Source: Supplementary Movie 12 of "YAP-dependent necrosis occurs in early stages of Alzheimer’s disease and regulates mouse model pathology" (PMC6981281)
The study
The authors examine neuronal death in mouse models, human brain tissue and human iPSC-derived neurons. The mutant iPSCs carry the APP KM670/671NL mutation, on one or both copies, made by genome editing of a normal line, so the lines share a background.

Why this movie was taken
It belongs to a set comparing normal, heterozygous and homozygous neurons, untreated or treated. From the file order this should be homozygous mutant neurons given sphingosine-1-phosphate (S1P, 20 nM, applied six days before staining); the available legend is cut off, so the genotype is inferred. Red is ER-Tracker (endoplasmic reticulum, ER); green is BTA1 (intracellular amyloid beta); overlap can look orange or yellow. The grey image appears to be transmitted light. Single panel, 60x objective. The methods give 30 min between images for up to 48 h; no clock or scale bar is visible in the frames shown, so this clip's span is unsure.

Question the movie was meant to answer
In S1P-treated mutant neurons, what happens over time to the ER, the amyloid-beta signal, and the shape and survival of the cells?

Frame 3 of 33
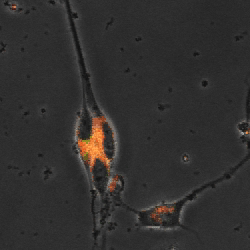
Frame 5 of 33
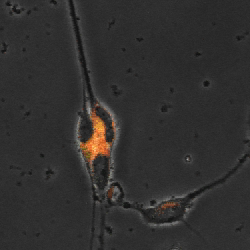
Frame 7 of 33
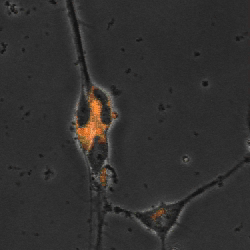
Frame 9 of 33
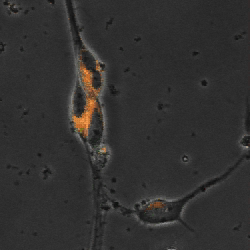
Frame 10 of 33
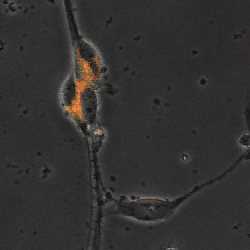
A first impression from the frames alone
Neighbouring neurons keep opposite ER polarity, which may mark which cell is set to move forward or back. From frame 13 on, the middle cell carries its ER ahead of its nucleus, while the leader and rear cell carry theirs behind. The same arrangement fits frames 3-9: the nucleus then at the rear has its ER ahead, and the flank nucleus has its ER behind. Each cell therefore seems to keep its own ER side through the rank change. The flank cell, with ER behind, is the one that reverses at frames 12-13. When the rear cell advances at frames 30-33, its ER slides from behind the nucleus to the flank. In many other migrating neurons the centrosome and Golgi lead the nucleus, so ER side could report the polarity axis. If so, the chain contains cells with opposed polarity, which would explain its tug-of-war behaviour. The ER positions are seen; the link to polarity is inference.

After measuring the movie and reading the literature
Neuron ER side does not predict cell movement
In one chain of three neurons the middle cell's ER (an internal membrane network) lies on the opposite side of its nucleus from its neighbours' for hours, but ER side matched the next movement in only 14 of 28 clear steps, which is chance.

Three neurons in one small cluster slide along a bundle of processes. The first reader proposed that each keeps its ER on its own side of the nucleus, and that this side may mark which way it will move. The decisive labels (membrane, centrosome, Golgi) are absent, and the test that could be run, ER side against movement, came out at chance.

What is seen: from frame 13 to 29 the middle cell's ER lies 8-20 px ahead of its nucleus, while the leader's and rear cell's lie 8-19 px behind. Before that the claim is weak. In frames 3-7 one merged, partly saturated mass sits among the nuclei; only one of three cells has a fairly clear ER side. At frames 30-33 the middle cell's ER also slides to the flank, as the rear cell's does.

ER side matched the next clear step in 14 of 28. The middle and rear cells, with opposite ER, both reverse over frames 12-15, and pairs that both moved went the same way in 17 of 19 cases. Taking out the shared movement does not rescue the idea: 6 of 13 single steps and 18 of 31 five-step moves match, with the leader at 13 of 15 but the rear cell at 2 of 11.

Some results fit the reader. Over frames 3-11 the bottom cell gained 58 px on the left cell, which then fell back most, so the cluster is not rigid. But the right cell, with ER beside or behind its nucleus, advanced as far.

In other movies lopsided ER appears in all five opened, including untreated normal cells. ER side changed in both cells measured. An isolated normal cell given S1P went from about 5-8 px on one side to 8-23 px on the other, and then its nucleus drifted towards that side, a point for the reader. A heterozygous cell went from 35-47% of ER on the outer side to 0-1% while its nucleus moved away from its ER.

I favour ordinary packing of ER around nuclei and neighbours in a largely jointly moving cluster, about 60 percent; the mechanical cause is untested. The paper shows this field in Fig. 10b but marks amyloid leakage and counts ballooning; Supplementary Fig. 15 shows YAP and amyloid; the searched text does not discuss ER side. The nearest opened work, on chain-migrating zebrafish granule neurons, links centrosome side to direction; ER is not a proven stand-in.

Limits: one cluster, hand-placed nuclei and borders, and a nine-fold loss of red signal.

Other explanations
(a) ER side reports a centrosome/Golgi axis that sets step direction (the first reader's idea): about 10 percent. For: R overtakes L and L falls back most (frames 3-17); one isolated cell moves towards its new ER side; nuclei move toward the centrosome in other neurons (PMC10695954). Against: 14/28 steps; 6/13 relative steps; L and R, with opposite ER, both reverse over frames 12-15; L matches only 2/11 relative five-step moves.
(b) ER side is a real inner axis hidden by bulk motion: about 20 percent. For: persistence in L and R; F matches 13/15 relative five-step moves. Against: removing bulk motion leaves no consistent effect (18/31 overall), and ER changes side in 2 of 2 other cells tested. No marker was imaged.
(c) Wrong ER-to-cell assignment, or bleaching leaving only the brightest ER: about 10 percent as the whole explanation. It affects frames 3-12 and possibly 25-33; borders are clearer at about 15-24.
(d) Mutation, amyloid or S1P as the cause of lopsided ER: very unlikely, as it is seen in untreated normal cells; not tested quantitatively.

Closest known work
Nearest opened: PMC2766073, zebrafish granule neurons in chains; the centrosome faces the direction of travel in 73% (72/98) of normal cells and is random without Cadherin-2. Same: neurons moving along each other, organelle side compared with direction. Differs: in vivo, centrosome rather than ER, many cells. Left as new: only that ER side, in one three-cell cluster of human iPSC-derived neurons, is opposed between neighbours for hours and does not match steps.
PMC10695954 (opened): cortical interneurons; nuclear movements go towards the centrosome, and reversal comes when it selects a new leading process. Differs: single cells, no ER.
PMC9120458 (abstract only): perinuclear ER build-up affects nuclear position in a wound assay. Differs: not neuron chains.
PMC4289176 (abstract only): actomyosin positions the Golgi before nuclear movement in granule neurons. Differs: Golgi.
Seven searches found no paper on ER side in neighbouring chain neurons.

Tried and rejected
ER side against one-, three- and five-step movement: chance. The same after removing the cluster mean: 6/13, 18/30, 18/31, inconsistent between cells. R's gain on its ER-behind neighbours from frame 13: 3/6 clear steps against L, 4/8 against F. Jittered hand positions: match 0.51, 0.45-0.58. Drift: debris moved at most 4 px and was subtracted. Repeated frames: none (frame differences 4.6-7.7 grey levels). Background phase correlation in a check was unreliable, since the fourth cell moves, and was replaced by debris matching. ER offsets for frames 1-12 were not attempted, because the merged mass cannot be split without a membrane label.

